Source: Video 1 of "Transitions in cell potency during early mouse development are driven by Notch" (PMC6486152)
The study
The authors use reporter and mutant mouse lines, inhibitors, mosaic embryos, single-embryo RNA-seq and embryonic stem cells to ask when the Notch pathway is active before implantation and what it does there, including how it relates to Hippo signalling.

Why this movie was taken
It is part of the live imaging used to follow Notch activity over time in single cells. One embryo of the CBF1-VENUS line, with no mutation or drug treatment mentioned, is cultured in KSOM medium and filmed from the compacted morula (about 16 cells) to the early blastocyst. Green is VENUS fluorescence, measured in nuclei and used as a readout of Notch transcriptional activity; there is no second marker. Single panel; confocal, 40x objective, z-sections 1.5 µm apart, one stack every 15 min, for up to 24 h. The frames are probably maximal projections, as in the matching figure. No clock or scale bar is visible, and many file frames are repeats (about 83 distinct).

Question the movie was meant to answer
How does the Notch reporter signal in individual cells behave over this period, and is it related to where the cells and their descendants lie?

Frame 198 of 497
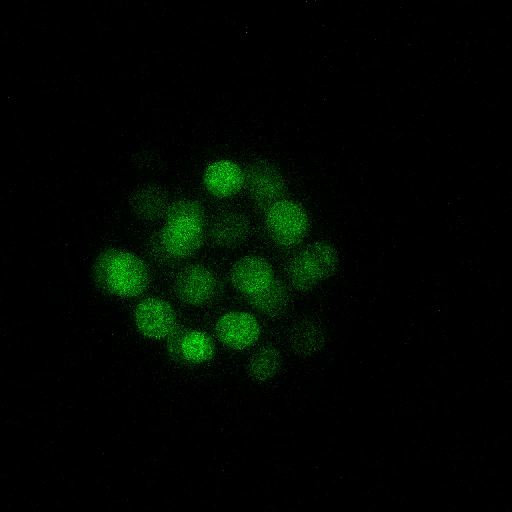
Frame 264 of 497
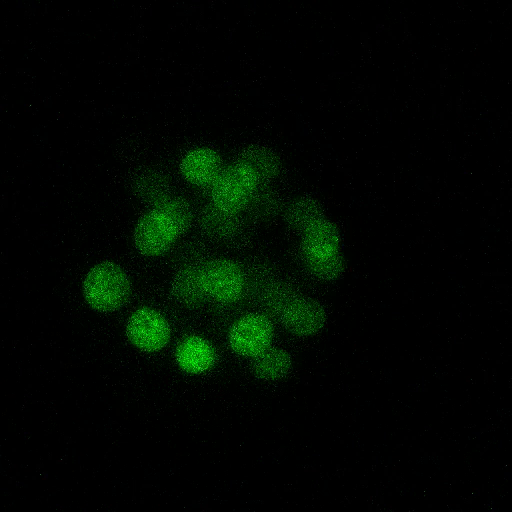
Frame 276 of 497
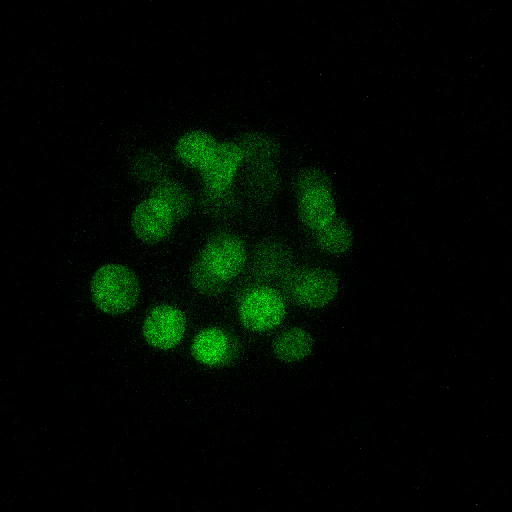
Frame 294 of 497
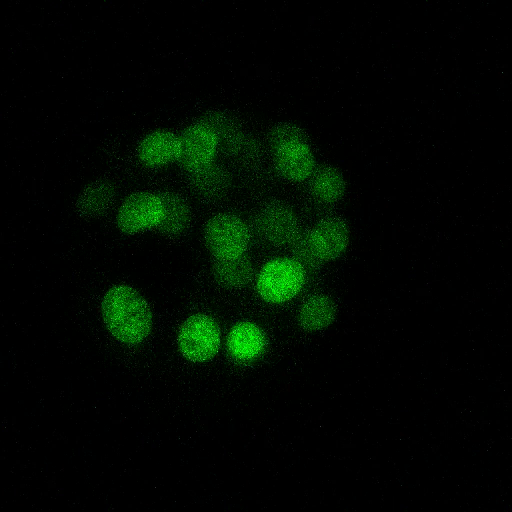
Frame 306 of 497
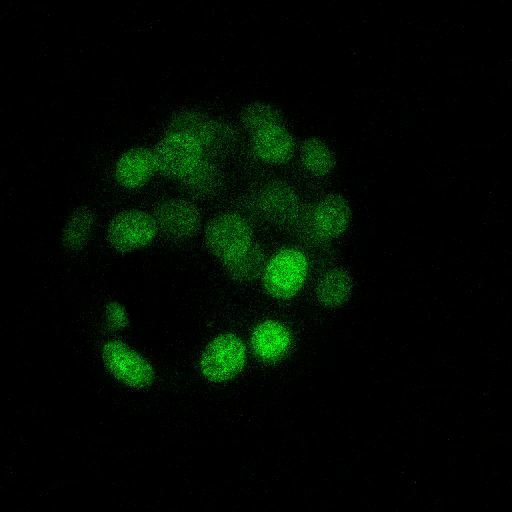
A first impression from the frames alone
Probable sisters from one bright mother keep unequal VENUS for hours. Seen: a bright mother divides (169-183). Both chromatin masses are visible as compact signals, then one daughter stays among the brightest nuclei and the other stays dim. The contrast was about twofold while compact and nearly threefold later. It persists to about 312 while the embryo turns, even when both nuclei are clear of each other. Known: histone-bound reporter should be shared almost equally at division. Inference: a contrast that grows and outlasts the turn could mean that sisters diverge in Notch output soon after birth. Fixed depth remains the main rival, because turning within the image plane would not change depth.

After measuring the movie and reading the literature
Sister brightness gap: depth likelier than Notch divergence
In one mouse morula a cell divides into a bright and a dim nucleus, but the roughly twofold gap is already there when the chromosomes separate and is about twofold again 13 hours later, so it does not show Notch activity drifting apart; the dim daughter probably just lies deeper under the microscope.

The test that would settle this, depth-corrected signal from the z-stack with a constitutive marker, cannot be run on the published movie. What follows is one pair in one embryo.

Seen. A bright outer cell divides at tp29-30 (frames 174-185) into two masses around one midpoint; both daughters can be followed. The reader's measurement holds: bright/dim 2.07 at tp30, about 3.2 half an hour later, 2.4-2.9 at frames 252-323.

The inference of growing Notch divergence does not hold. The gap is already 1.95-2.05 in summed chromatin at separation, where a histone-bound reporter should be near equal; 6 of 8 pairs measured in this movie were 1.03-1.46, the target and one other were larger. Followed past the reader's window, the ratio is mostly 1.7-2.3, with a bump to 2.8, and ends at 1.89 after 13 h. While the bright sister brightened, an unrelated bright neighbour did the same.

Depth is the likeliest cause, by inference. Video 2 matches this embryo mirrored: ten nuclei at tp82 fit with 2-15 px residual. Near tp30 a very faint nucleus falls on the front sphere, the dim sister on a sphere in full view, and the bright sister where front spheres hide it. If front is the far side, the dim sister is deep. The authors state that signal decays with distance and corrected for it.

Against this reading: the tp30 placement rests on three hand-chosen anchors, and a bright neighbour lies only about 27 px from the same front sphere; edge blur showed no clear difference; at tp82 the dim sister (79) is dimmer than two other edge nuclei (95, 101). The ratio was above 2.3 for most of tp31-54. Also, 2 of 5 followed comparison pairs (tp59, tp64) started equal and became unequal for hours before evening out, so a projected ratio can change after birth for reasons not separated here.

The paper tracked this embryo; its tree has first divisions near tp30, and it plots one other, depth-corrected sister pair staying about 1 SD apart beside families whose sisters run together (Figure 3-supplement 2C-E). Lasting sister differences are thus already in print; nothing is established as new here.

Conclusion: observation confirmed (1 pair); interpretation not supported; depth about 70%, cause untested.

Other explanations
(a) Sisters diverge in Notch output after birth: about 10%. For: ratio rises to 3.2 in 30 min, above 2.3 for most of tp31-54; D dimmer than edge peers at tp82; the paper's depth-corrected Cell 15 sisters stay apart. Against: gap present at separation; not larger at the end; a stable reporter cannot be lost so fast. (b) Unequal inheritance of reporter or chromatin: about 7%. For: summed signal 1.95-2.05 at separation, and tp18 pair 1.79. Against: 6 of 8 pairs 1.03-1.46. (c) Depth plus a modest real difference (below about 1.5-fold): about 10%; not excludable without z. (d) Not sisters: under 3%. (e) Bleaching, saturation, repeated frames: do not explain it.

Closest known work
Nearest: PMC6486152 (opened, source), persistent depth-corrected sister gap in one plotted family; different division. PMC3201213 (opened, passages): short-lived Hes5 Notch reporter in chick neural tube; 21 of 24 Notch-active mothers gave similar siblings, dissimilar siblings came from Notch-inactive mothers. PMC3663770 (opened, passages): the CBF:H2B-Venus line, perdurance stated, no signal seen in E3.5-4.5 ICM, no sister analysis in what I read. PMC5370188 and PMC11574361 (opened, passages): Cdx2-eGFP and nuclear tracking, no sister Notch comparison in what I read. PMC4034423 (abstract only). Left as new: nothing established; only a possible second example of the source's Cell 15 pattern.

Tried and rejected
Mask integrals after tp30 failed (nuclei merge). Edge width too noisy. All comparison pairs, a check (tp12 and tp55 measured at separation only): tp12 1.29; tp14 1.27, then 1.39-1.41; tp18 1.79, then 1.59-3.03; tp54 1.46, then 1.71 falling to 1.06-1.12; tp55 1.05; tp59 1.09, then 1.25-1.60 for about 4 h and 0.94 at tp80; tp64 1.03, then 0.54-0.68 and 1.14 at tp80. So 2 of 5 followed pairs (tp59, tp64) became unequal after an equal start and evened out later; this goes against 'equal at separation means equal after', and projected ratios alone cannot say whether that was movement or reporter. Identity in later steps was by eye.

